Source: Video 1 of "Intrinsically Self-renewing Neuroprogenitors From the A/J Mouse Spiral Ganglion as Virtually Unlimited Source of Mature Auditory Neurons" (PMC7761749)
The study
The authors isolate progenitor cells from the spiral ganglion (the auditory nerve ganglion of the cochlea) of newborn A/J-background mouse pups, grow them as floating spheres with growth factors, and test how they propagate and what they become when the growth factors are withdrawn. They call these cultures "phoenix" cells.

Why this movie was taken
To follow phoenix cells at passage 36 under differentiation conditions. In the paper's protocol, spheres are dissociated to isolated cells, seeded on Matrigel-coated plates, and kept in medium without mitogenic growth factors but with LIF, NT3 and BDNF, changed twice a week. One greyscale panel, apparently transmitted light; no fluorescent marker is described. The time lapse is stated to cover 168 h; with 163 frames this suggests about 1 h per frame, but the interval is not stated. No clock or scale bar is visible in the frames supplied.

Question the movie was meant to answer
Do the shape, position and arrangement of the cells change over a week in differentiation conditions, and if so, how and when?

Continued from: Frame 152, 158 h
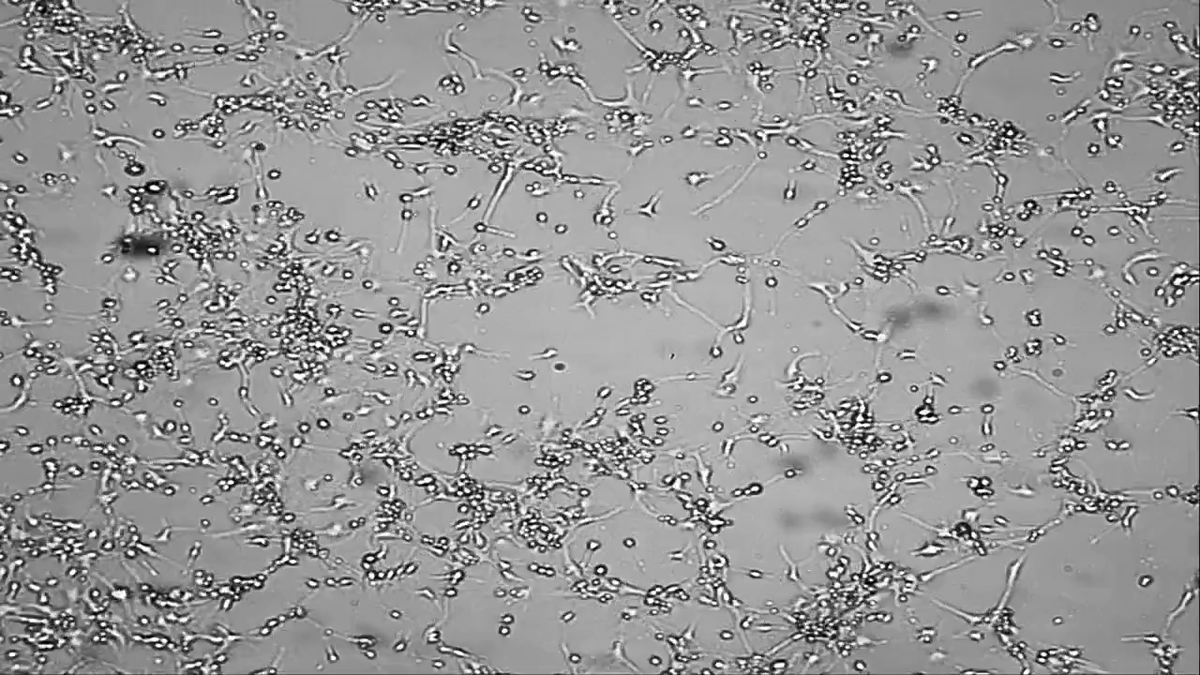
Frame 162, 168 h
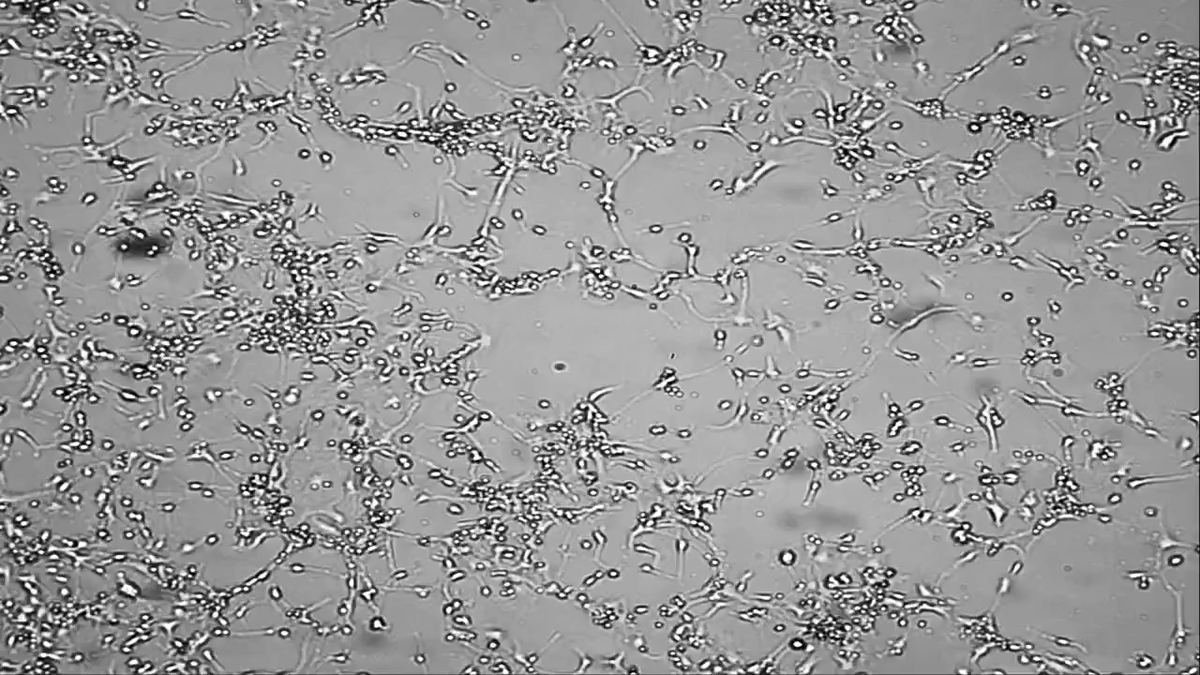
Phoenix cells end the week still rerouting a network rather than settling into one, though more slowly than in the first days. The parted cord above the cell-free space draws back together by about 161-163 h, and by 168 h its right side runs into a long chain across the sparser field. The raft above has fused with its left neighbour and now reaches this cord at two places: the straight strand persists on the left, while a hanging process on the right becomes a chain of cells meeting the cord by 168 h. Contact-guided crawling and actomyosin pulling probably closed these gaps. One image is held from about 164 to 167 h, so the last steps happened unseen.

Elsewhere adhesion yields. Below the space, a clump packs around a small opening by 163-164 h and is spindle cells by 168 h, and the long oblique lower-right strand is lost. The bipolar cell beside it keeps its place to 164 h, and at 168 h a second body lies on its path, so some links last two days or more. The left-central hub stays intact.

Over the week, rounded cells have partly become elongated, linked assemblies, mostly through motility, with no clear change in number. Neuronal or glial fate would need markers.

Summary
Phoenix cells organise through a contest between grip on Matrigel and adhesion to one another. Crawling, actin protrusion and actomyosin pulling are the probable drivers, though none was measured. At 0 h the cells were dispersed and mostly round, with a few spindle-shaped or branched. Within hours polarised cells were changing shape and exchanging neighbours. By 14 h elongated cells and short strings were commoner, and by 21-27 h clusters, some opening into stars, stood among wider open substrate. By 37 h hubs and cords formed a patchy network, with long branching paths across the upper field at 66 h.

The network then kept rerouting, but more slowly after about 80 h. A cord was lost between 75 and 76 h, strings joined into an arched cord by 83 h that had split by 95 h, and a cord above the cell-free space parted by 158 h and had rejoined by about 163 h. The left-central hub persisted while its packing changed, creeping a few cell widths late on. One bipolar cell at lower right held the same span from about 114 h to at least 164 h. Many cells stayed round, and the number of cell-body-like spots stayed within about 20%, so no large net growth or loss occurred, although division and death could balance.

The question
Yes: shape, position and arrangement all change. The movie answers whether and when clearly at the population level, but how only partly. Dispersed round cells give way to more elongated cells, then to clusters, cords and cell-free spaces. Clumping roughly doubles by about 40 h and then levels off, and open substrate is widest near 66 h; after that, connections change more than the overall type of pattern. The last hours are uncertain, because one image is held from about 164 to 167 h.

Hourly frames support migration and contact remodelling, but cells often cannot be followed individually, so division, death and process growth may contribute. A brief lighting dip at 76 h may mark a disturbance of the culture. With no markers or control kept in mitogens, neither lineage nor dependence on differentiation conditions can be judged.

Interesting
First, the left-central hub outlasts its links. It could contain strongly anchored cells, or sit on a favourable Matrigel patch, although its late creep argues against a strictly fixed patch. I am fairly confident of the persistence, not the cause. Sparse nuclear labelling with tracking, integrin or cadherin blockade, and reseeding on uniform laminin would help.

Second, many cells remain round and refractile for a week beside elongated ones. They could be a progenitor reserve, since LIF keeps some spiral ganglion progenitors cycling (PMC2080640), or weakly adherent, dividing or dying cells. Round shape need not mean undifferentiated: in the paper's companion movie of 7-day phoenix cells, glutamate raises the calcium signal in many cells with round bodies. Live viability dyes, EdU, and Sox2, neuronal and glial markers on tracked cells would separate these.

Third, long strands fall into two kinds. Most bend, vanish and reappear, which suggests stretched, motile or glia-like cells. The lower-right bipolar cell instead keeps both processes in place for about two days, and a curved cell beside the cell-free space can be followed from about 98 h to the end. These may be cells that are stabilising as neurons or glia; my confidence in the persistence is high, in the identity low. Sparse membrane labelling with TUJ1, S100 and Sox10 staining would identify the strands, and laser-cutting would test tension.

